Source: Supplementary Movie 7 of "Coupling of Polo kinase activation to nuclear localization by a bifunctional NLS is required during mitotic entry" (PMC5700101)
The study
The authors use cultured Drosophila cells, embryos and flies to study how the activity and the location of Polo kinase are controlled as cells enter mitosis, and how Polo acts on the phosphatase Cdc25 (String), which activates Cdk1.

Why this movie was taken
To follow Cdc25 in living cells through division. A stable D-Mel2 (Drosophila) cell line expresses GFP-Cdc25 (green) and RFP-Lamin (red, marks the nuclear envelope). No mutant is named; the matching figure used medium with DMSO as a mock treatment, but it is not stated whether this movie is the same recording. Three panels, left to right: GFP-Cdc25, RFP-Lamin, merge. Spinning disk confocal, one picture every 3 min; the printed clock runs from -27 to 108 min, with time 0 set at nuclear envelope breakdown (NEB), judged from RFP-Lamin. Scale bar 5 µm.

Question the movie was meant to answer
Where is GFP-Cdc25 in the cell over time, and does its distribution change relative to the RFP-Lamin signal?

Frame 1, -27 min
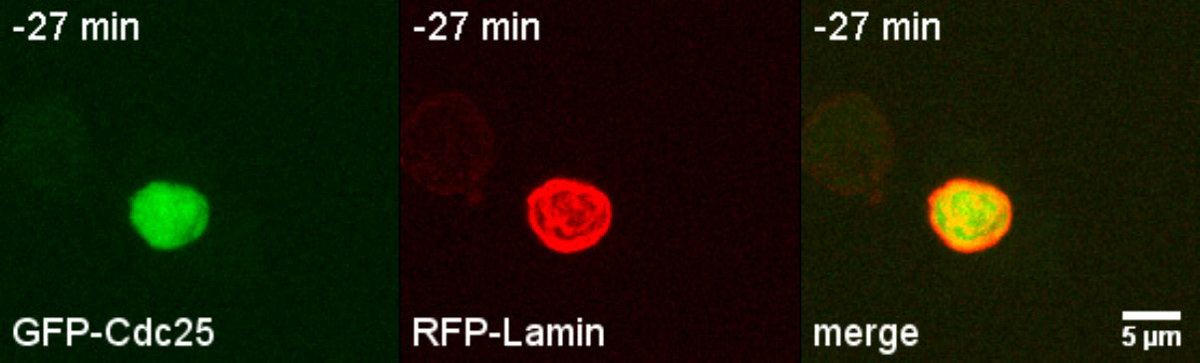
This cell is still in G2, 27 min before its nuclear envelope breaks down, and it holds nearly all its detectable Cdc25 inside the nucleus. GFP-Cdc25 fills the nuclear interior and stops at the RFP-Lamin rim, while the surrounding cytoplasm is barely above background. Such a steep difference implies that import outpaces export, or that Cdc25 is retained inside, and that the envelope is a working barrier. The continuous lamina supports this. Lamin also forms curved internal strands, probably folds of the envelope, perhaps exaggerated by extra tagged lamin. The neighbouring cell expresses both markers only weakly, so it says little.

From other work, Wee1 and Myt1 keep Cdk1–cyclin B inactive by phosphorylating it, and Cdc25 (String in flies) removes those phosphates. Active Cdk1 then promotes further Cdc25 activation and Wee1/Myt1 inhibition, making entry switch-like. Polo can also promote Cdc25 activation, but a kinase must reach its substrate, so the compartment each occupies matters.

The movie therefore tests whether Cdc25 stays behind this barrier until the lamina opens, or relocates earlier, and where it goes after division. GFP reports Cdc25's location and abundance, not its phosphatase activity; neither Polo nor Cdk1 is labelled.

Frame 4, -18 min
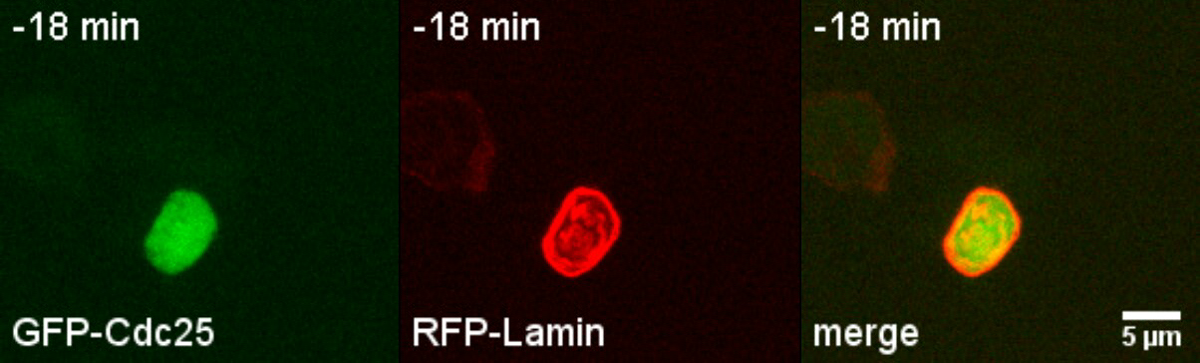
The cell is still holding Cdc25 inside an intact nucleus 18 min before breakdown, so no clear redistribution has begun. GFP-Cdc25 still fills the interior and stops at an unbroken RFP-Lamin rim. The cytoplasm carries at most a trace of haze, too weak to call export. If any Cdc25 is being activated at this point, it has not required a bulk move out of the nucleus, though a small or rapidly shuttling pool would escape detection.

The nucleus itself is not static: its outline goes from rounded to roughly triangular, back to round, then to an elongated oval, with no steady trend. Cdc25 follows each shape without leaking, so the barrier tolerates this deformation. Microtubules and motors probably push and pull on the envelope, although an uneven nucleus turning through the optical section could look similar. The internal lamin strands rearrange within minutes, which fits pliable envelope folds better than a fixed internal scaffold.

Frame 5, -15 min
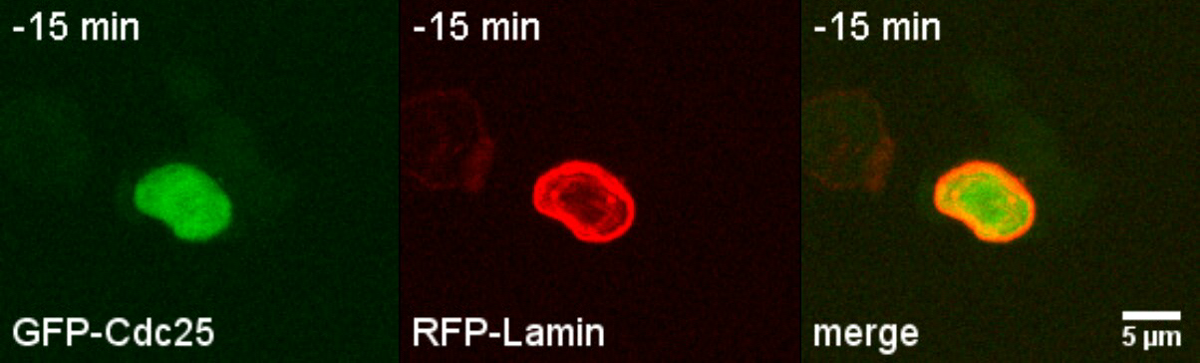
The cell has begun to let Cdc25 out of a closed nucleus at 15 min before breakdown, while something bends that nucleus more sharply than in the previous frame. Cytoplasmic GFP-Cdc25 now outlines the lobed cell body, about one and a half times brighter than at -18 min, and the nucleus has dimmed by about a tenth. The trace at -18 min was already slightly above the earlier frames, so this is a second rise in a row, which fits early export better than a changed optical section. The nucleus still holds Cdc25 roughly ten times brighter than the cytoplasm, so the barrier is far from lost.

The envelope has gone from a smooth oval to a bean with a dent on one side, and its long axis has swung round by roughly a right angle in 3 min. The RFP-Lamin rim is continuous through the dent, and GFP-Cdc25 follows the new contour, so this is bending rather than rupture.

A local dent suggests a local push, perhaps from microtubules at a centrosome; in other animal cells, prophase centrosomes and dynein indent the envelope before it opens. Neither is labelled here, and rolling of an already uneven nucleus could also expose a dent.

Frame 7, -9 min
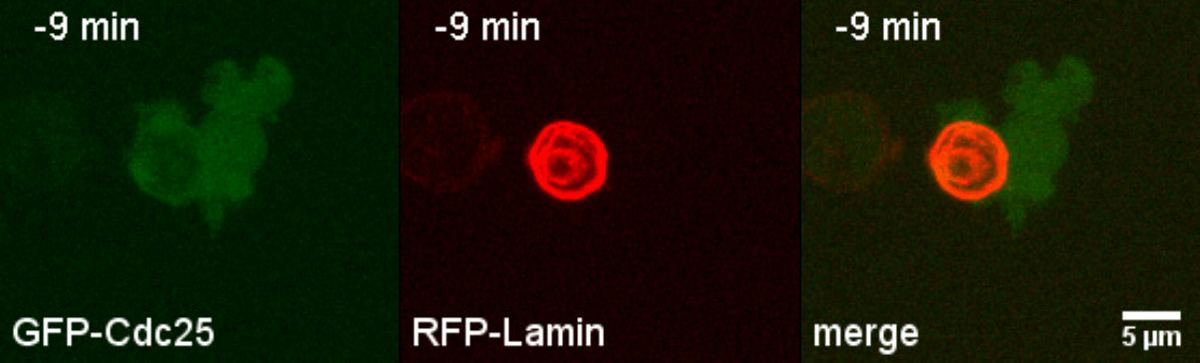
The cell has moved Cdc25 out of its nucleus about 9 min before envelope breakdown, across a lamina that still looks closed. At -12 min nuclear GFP-Cdc25 had fallen by about a third while the cytoplasm brightened by more than half; in the next 3 min the nucleus lost about three quarters of what was left. Its interior is now dimmer than the cytoplasm, which fills the lobed cell body, and the RFP-Lamin rim remains continuous. The opposite changes in the two compartments favour relocation over simple nuclear degradation, although the total in this section also drops by about a third, so some Cdc25 spread out of the plane or was lost.

A leak alone should only even out the two sides, so the reversed gradient suggests that export now outpaces import, or that Cdc25 is held in the cytoplasm. Chromatin excluding some protein could add to the deficit, and an intact lamina does not prove the pores are still selective. Phosphorylation of Cdc25 probably drives the switch, placing it with cytoplasmic Cdk1–cyclin B, but this is not shown.

The nucleus has rounded up, with prominent internal lamin folds, perhaps from shrinkage or a different section.

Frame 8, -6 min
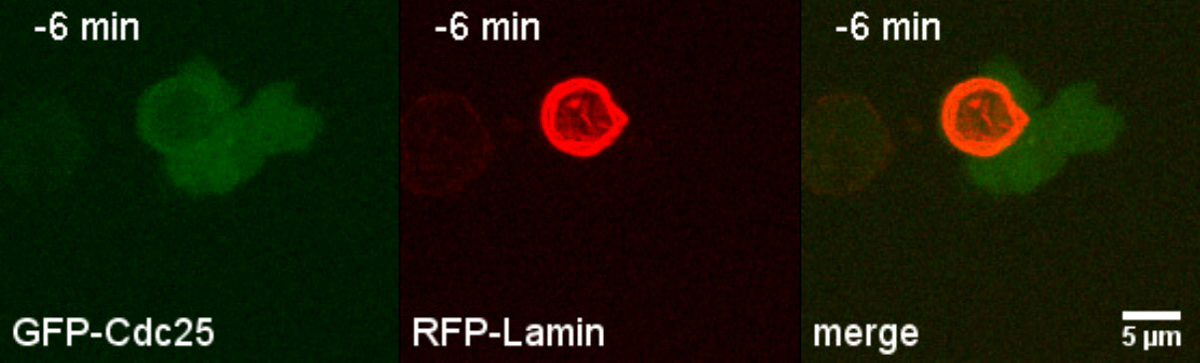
The cell keeps Cdc25 mainly in its cytoplasm while the nucleus stays enclosed, so the reversed distribution has now lasted from -9 to -6 min. GFP-Cdc25 remains dimmer inside the nucleus than in the surrounding cell body, and the RFP-Lamin rim is unbroken with no visible lamin spreading into the cytoplasm. Persistence makes a passing focus shift less likely and fits a changed transport or retention balance. A faint Cdc25 edge around the nucleus could be envelope-associated protein, but a thin layer of cytoplasm would look similar.

The envelope has meanwhile been drawn into a sharp point facing the bulk of the cytoplasm. A point suggests a focused outward pull, probably by dynein and microtubules near a centrosome, although neither is labelled. The large internal lamin loops have given way to a few short strands, perhaps because tension opened the folds or the nucleus turned. The haze of lamin inside could be early loosening or envelope outside the focal plane; either way, the rim has not dispersed.

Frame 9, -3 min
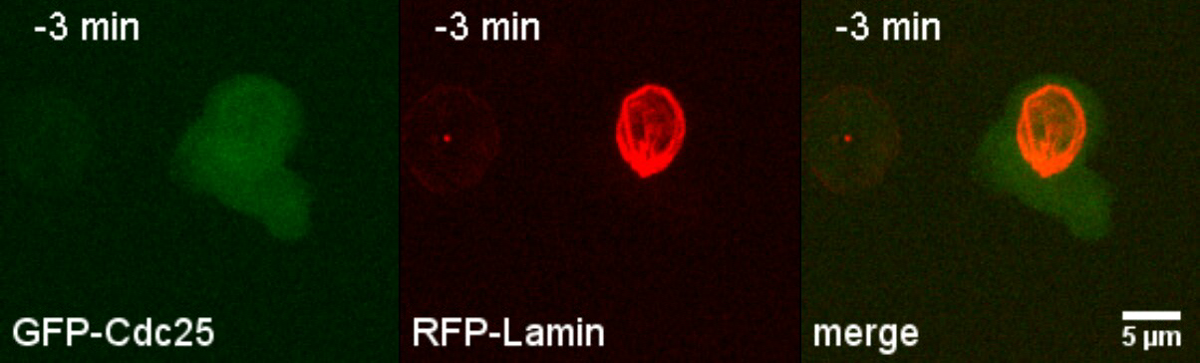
The cell is still drawing its envelope toward one focus 3 min before breakdown, and the barrier has started to fail. GFP-Cdc25 inside the rim has risen by about half since -6 min while the cytoplasm has dimmed, so the nuclear deficit is gone and the interior at least matches the cytoplasm. A faint RFP-Lamin haze also appears in the cytoplasm well away from the rim for the first time. Together these suggest that pores are losing selectivity and lamin subunits are leaking out while the rim itself shows no clear gap. In S2 cells, envelope sections hold far fewer pores by early prometaphase (PMC6003134). Cytoplasm above or below a smaller nuclear profile could add some GFP, but not the lamin haze.

The lamina gathers into pleats converging on one point. RFP-Lamin is thick where the pleats meet and thinner on the opposite side, as expected if a focused pull bunches the envelope at one pole and stretches it elsewhere. Dynein and microtubules at a centrosome remain the likely source; in other animal cells, such pulling helps tear the lamina. The point still faces the bulk of the cytoplasm although cell and nucleus have turned, so it is probably the same attachment. These pleats weaken my earlier guess that tension was opening the folds.

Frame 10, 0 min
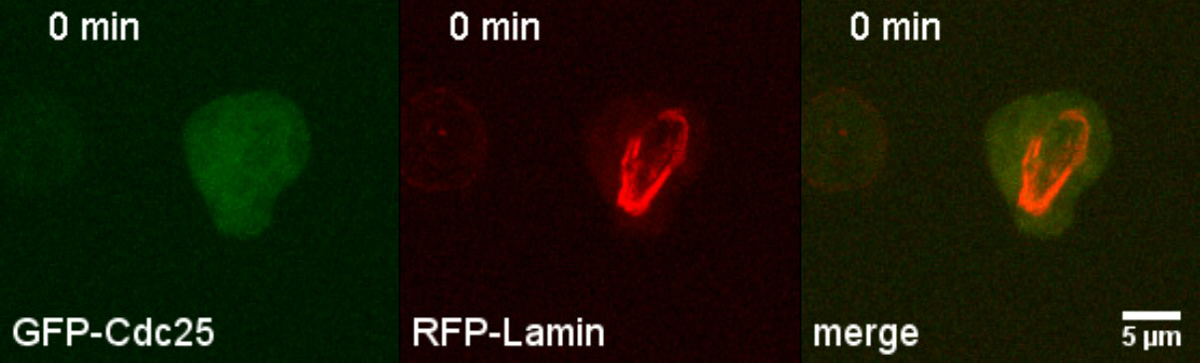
The cell has now opened its lamina: RFP-Lamin, unbroken until -3 min, has a wide gap along one flank, and the lamin haze in the cell body has grown several-fold from the faint trace at -3 min. The gap and haze together suggest rupture plus release of lamin subunits; in other cells, Cdk1 and other mitotic kinases phosphorylate lamins and make the polymer come apart. The membranes may not all be gone: in S2 cells they persist around the early spindle, with openings at the poles (PMC6003134), and they are not labelled here. Disassembly is uneven. The thick lamin at the gathered pole persists, while the gap lies away from it, toward the thinner end. That fits a focused pull tearing a weakened, stretched lamina, although the remnant may last simply because more lamin was bunched there.

GFP-Cdc25 is almost even across the former nucleus and cytoplasm, as it nearly was at -3 min, so mixing began before the visible gap. Its main relocation was already visible by -9 min, so lamina opening cannot have caused it. The cell body has also drawn in its side lobe and become rounder, probably through mitotic cortical tension.

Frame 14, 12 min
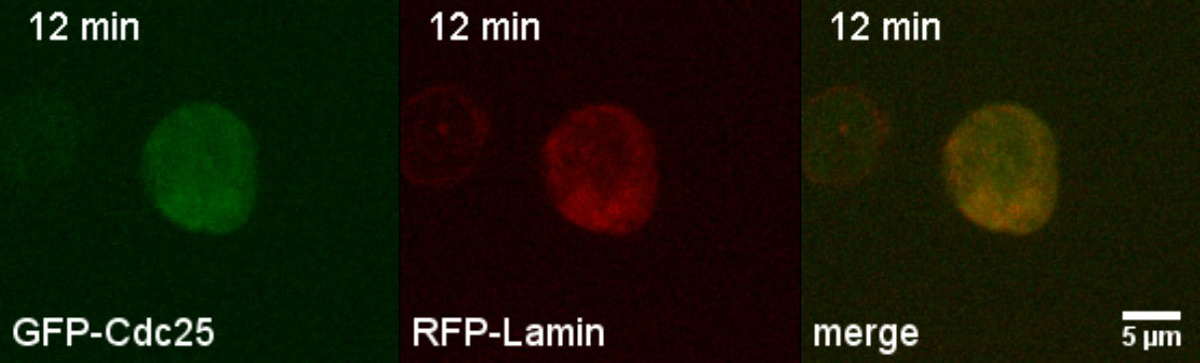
The cell takes almost all of its lamina apart over these 12 min and is now a round mitotic cell, with at most short traces of filamentous lamin near the former pleated pole. The tear widened by 3 min, the rim broke into separate pieces by 6 min, and these shrank in place along the former envelope until none stood out clearly at 12 min. Soluble RFP-Lamin rose throughout the cell body meanwhile, so the polymer is released for possible reuse rather than simply destroyed. Sustained Cdk1 activity probably drives this. The bunched pole lasted longest, which supports my view that its thickness delayed disassembly.

GFP-Cdc25 stays spread through the cell without a clear drop, so opening the nucleus triggered neither rapid loss nor strong concentration on one structure. Both proteins are slightly dimmer in a central region and brighter toward the former pleated pole. Chromosomes and spindle, or membranes around them, probably occupy that centre and exclude both; in S2 cells a network of endoplasmic reticulum encases the mitotic apparatus (PMC6003134). This shared pattern need not reflect specific Cdc25 targeting. Neither chromosomes nor spindle is labelled, so the mitotic stage remains unknown.

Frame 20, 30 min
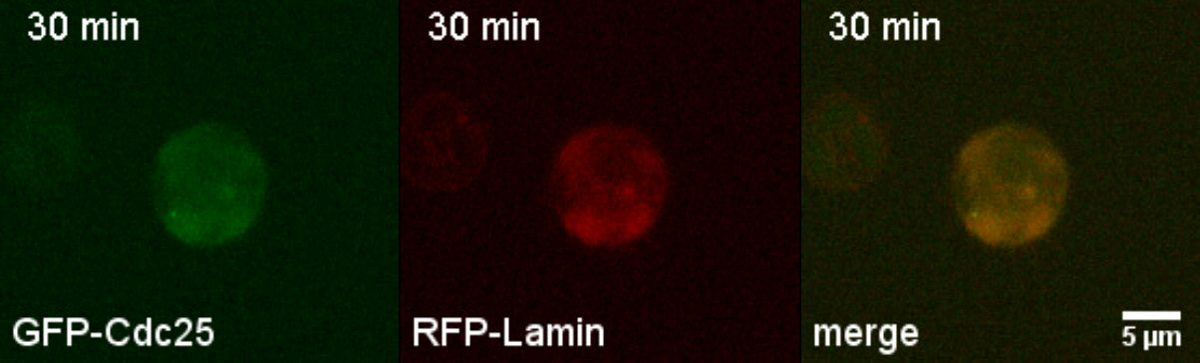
The cell stays in mitosis throughout these 18 min: it becomes more nearly spherical, shows no cleavage furrow, and RFP-Lamin does not rebuild a rim. A short lamin strand at the former pleated pole at 15 min is the last clear filament. Mitotic kinases, especially Cdk1, are probably still keeping lamins depolymerised. The spindle checkpoint may be delaying anaphase while chromosomes attach, but neither chromosomes nor spindle is labelled.

The cytoplasm stays unevenly divided, with RFP-Lamin concentrated at one end of the cell and a dimmer zone occupying much of the rest. The border between them sharpens from about 21 min. GFP-Cdc25 follows this pattern more weakly. The match supports shared exclusion by a spindle-sized region, perhaps bounded by membranes, over specific Cdc25 targeting. A spot shared by both proteins inside the dim zone at 30 min could be a pocket of cytoplasm. A separate, sharper GFP point near the cell edge, faint at 18 min and bright at 30 min, has no matching lamin; a vesicle or small aggregate is likelier than a Cdc25 site.

Mean Cdc25 signal is about 15% lower than at 12 min while lamin in the same cell holds steady, so focus is an unlikely cause. GFP bleaching or slow degradation could explain it.

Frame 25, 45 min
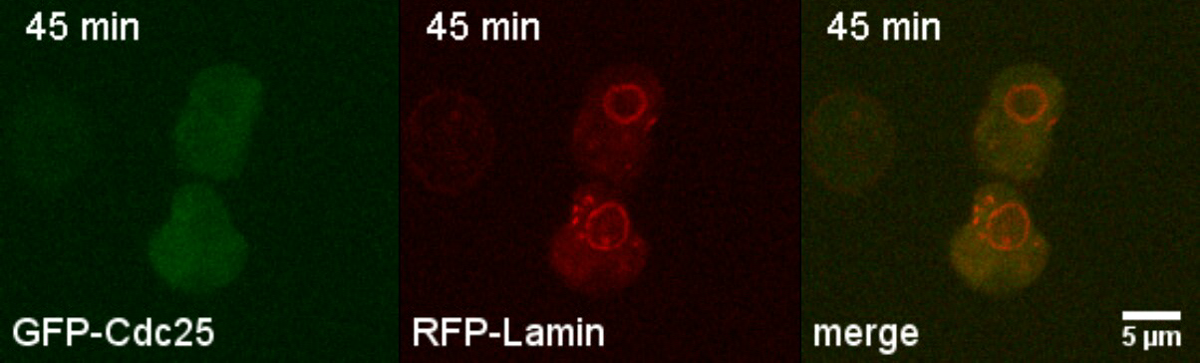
The cell leaves mitosis in this interval, dividing in two and rebuilding a nucleus in each daughter. It lengthens by 36 min, consistent with anaphase, and a furrow pinches its middle by 39 min while RFP-Lamin is still dispersed. Uneven, partly open rims appear in both daughters at 42 min and become smooth rings by 45 min. Cyclin B destruction probably lowers Cdk1 activity, letting phosphatases reverse lamin phosphorylation so that lamin polymerises around chromatin. The cytoplasmic lamin haze falls as the rims form, supporting reuse of the released pool. Bright lamin spots beside one nucleus could be stray assemblies or envelope fragments.

GFP-Cdc25 is shared between both daughters but shows no clear enrichment inside the new rims. A closed-looking lamina therefore does not immediately restore the G2 pattern; import may need working pores, Cdc25 dephosphorylation or more time. Cdc25 is also dimmer than at 30 min, through degradation at mitotic exit, bleaching or cell flattening, which this movie cannot separate.

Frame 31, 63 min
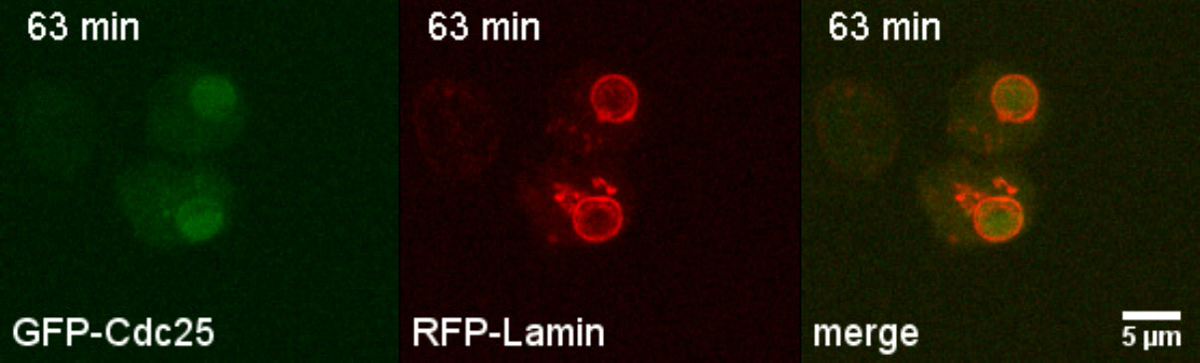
Both daughters are pulling Cdc25 back into their nuclei, restoring the kind of distribution the mother had in G2. GFP-Cdc25 is still nearly even at 48 min, is faintly enriched within the rims by 51 to 54 min, reaches about twice the cytoplasm at 57 min and about two and a half times by 63 min, as the nuclei brighten. Cell spreading could thin the cytoplasmic signal, but cannot by itself explain nuclear brightening, so import or nuclear retention has resumed. Enrichment starts about 6 min after the rims look closed and is clear by about 12 min, probably while pores mature or Cdc25 loses its mitotic phosphates.

The lamina thickens as the remaining RFP-Lamin haze drains, and the nuclei widen slightly, from about 3.4 to 3.8 µm, as expected if import supplies new envelope material. One daughter also gathers many lamin clumps outside its nucleus, mostly on the side facing its sister, which has only a few small, scattered ones. Because no clear filament was seen from about 18 to 33 min, these are probably new, misplaced assemblies, perhaps promoted by excess tagged lamin, rather than old envelope fragments. Cdc25 does not fill them. A single GFP point lies among or beside the larger clumps in several frames, but a similar point was present in the mitotic cell before any clump formed.

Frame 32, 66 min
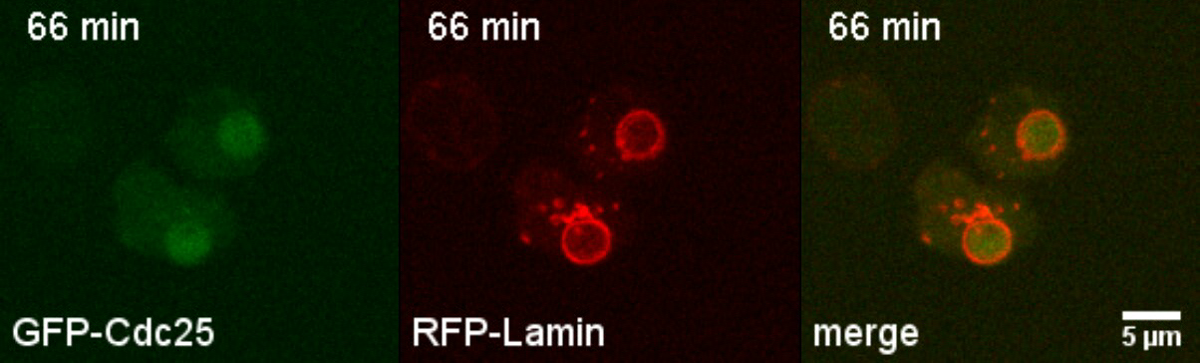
Both daughters keep Cdc25 concentrated in their nuclei, with little further gain over these 3 min: GFP-Cdc25 still fills each closed RFP-Lamin rim, about two and a half to three times brighter than the cytoplasm. Import and retention are therefore holding a gradient, although it remains far shallower than in the G2 mother, where the difference was more than twentyfold.

The extranuclear lamin clumps are mobile. In the daughter with the larger clumps, two groups beside the nucleus have become a compact mass touching the rim, with smaller spots around it. Microtubule motors may carry them toward a centrosome near the nucleus, or they may ride on membranes continuous with the envelope; neither is labelled, and a changed optical section could also regroup them. The rim shows no matching thickening, so contact is not yet clear incorporation.

The sister's clumps are smaller and scattered. As it shifts and turns, they lie on the side of its nucleus with most cytoplasm, so facing the other daughter is probably not what positions the clumps.

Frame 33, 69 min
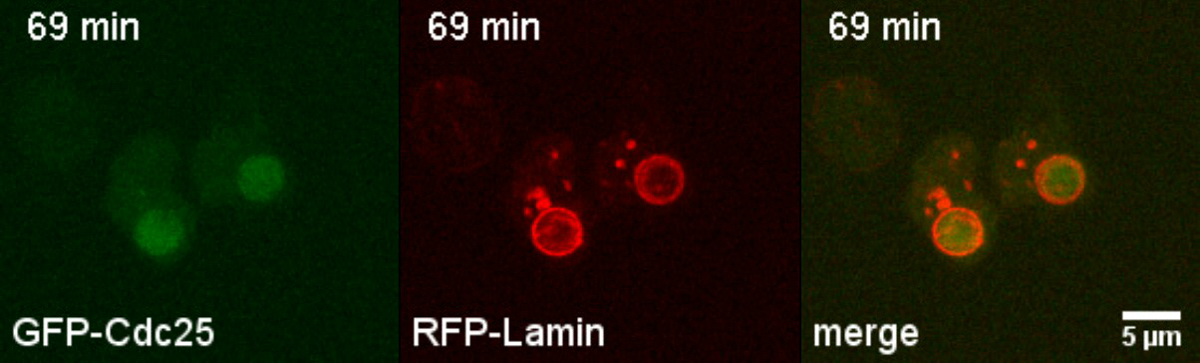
Both daughters are still loading Cdc25 into their nuclei: GFP-Cdc25 stands out a little more strongly above the cytoplasm within each closed rim than at 66 min, so the gradient had probably not levelled off as I suggested. The step is small and a focus change could contribute, but both nuclei shift the same way, which fits continuing import or retention.

The extranuclear lamin remains separate from the lamina. In the daughter with larger clumps, the mass that lay along the rim now extends away from it as a few rounded bodies, touching at one end, so contact did not lead to wholesale incorporation. The sister shows two brighter, rounder spots where it had several faint ones; they may have merged, or others may have left the focal plane. Its rim has also lost its small bumps, through smoothing or rotation.

Lamin strands now cross the first daughter's nucleus, resembling the mother's envelope folds, though a grazing section could expose them too.

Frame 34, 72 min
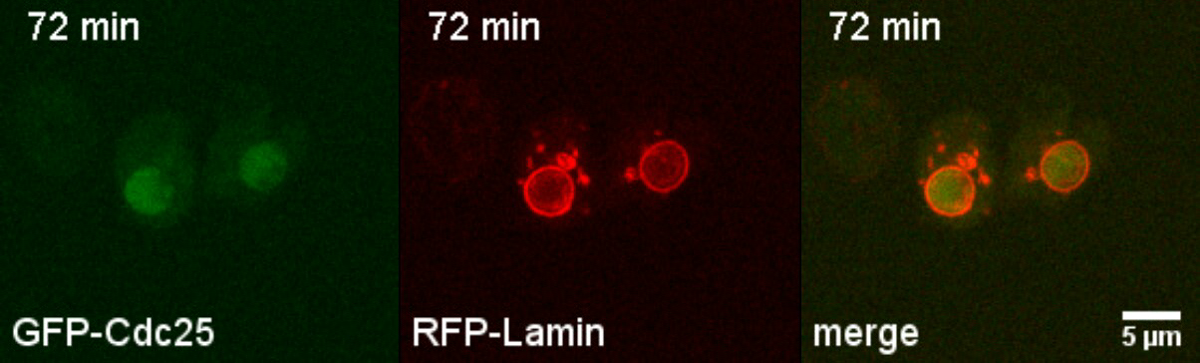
Both daughters keep the Cdc25 they had loaded by 69 min: GFP-Cdc25 within each closed RFP-Lamin rim stays at its 69 min level, now more than three times a cytoplasm that is dimming slightly. The rise at 69 min did not reverse as the cells turned, so it was probably real loading rather than a passing focus change, even though this step adds little.

The extranuclear lamin is what reorganises. In the daughter with larger clumps, the main mass now sits against the nuclear flank nearer the sister instead of the opposite flank. In the sister, the two separate spots are replaced by a cluster close to the rim. Motors could carry the clumps around the nucleus, but the cells turning through the optical section could do the same. Some clumps now look hollow, with dim centres, which suggests lamin coating small membrane bodies rather than solid aggregates. Drosophila's B-type lamin has a lipid anchor that would favour this, if that is the tagged form. Cdc25 is not visibly enriched in them.

The strands across the first daughter's nucleus have mostly gone, so a grazing section is now likelier than lasting folds.

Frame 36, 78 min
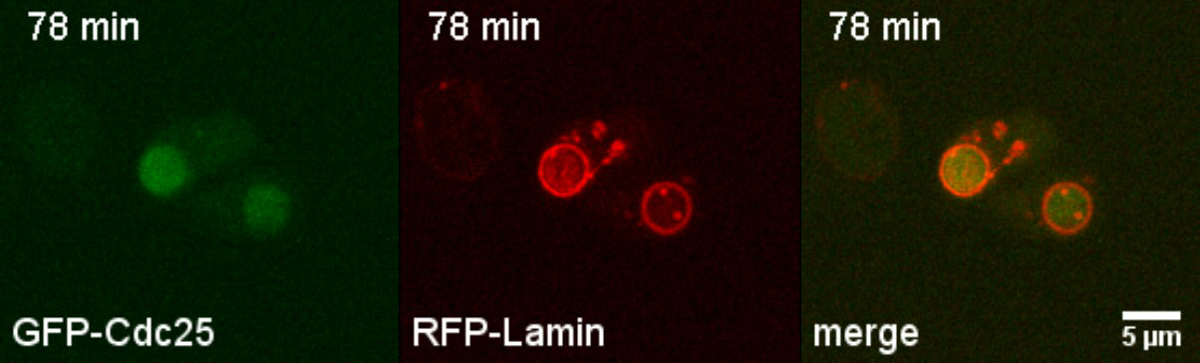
Both daughters keep Cdc25 inside closed nuclei while their bodies shift and turn, so the gradient survives considerable movement. The nuclei stand about 13 µm apart at 75 min, up from 10 µm, and are back to between 9 and 10 µm at 78 min, with the line joining them tilted; the cells are probably swinging about their shared contact. GFP-Cdc25 is stronger in the first daughter's nucleus at 78 min, but its sister's dims, so this step is as likely to be focus as further import. Over the interval the cytoplasm has thinned, leaving both nuclei about four times brighter than it.

The first daughter's extranuclear lamin moves off the nuclear flank by 75 min and spreads into the cytoplasm-rich side; at 78 min a thin, beaded lamin strand joins one clump to the rim. This favours my earlier idea of lamin-coated membrane, perhaps a tubule continuous with the envelope, over free solid aggregates, although a row of separate bodies could look similar.

In the sister, clumps touching the rim at 75 min are replaced by two lamin spots within the nuclear outline at 78 min. The nucleus probably rolled, placing surface clumps or infoldings over its interior; true intranuclear lamin foci remain possible. Cdc25 shows no visible enrichment at either spot.

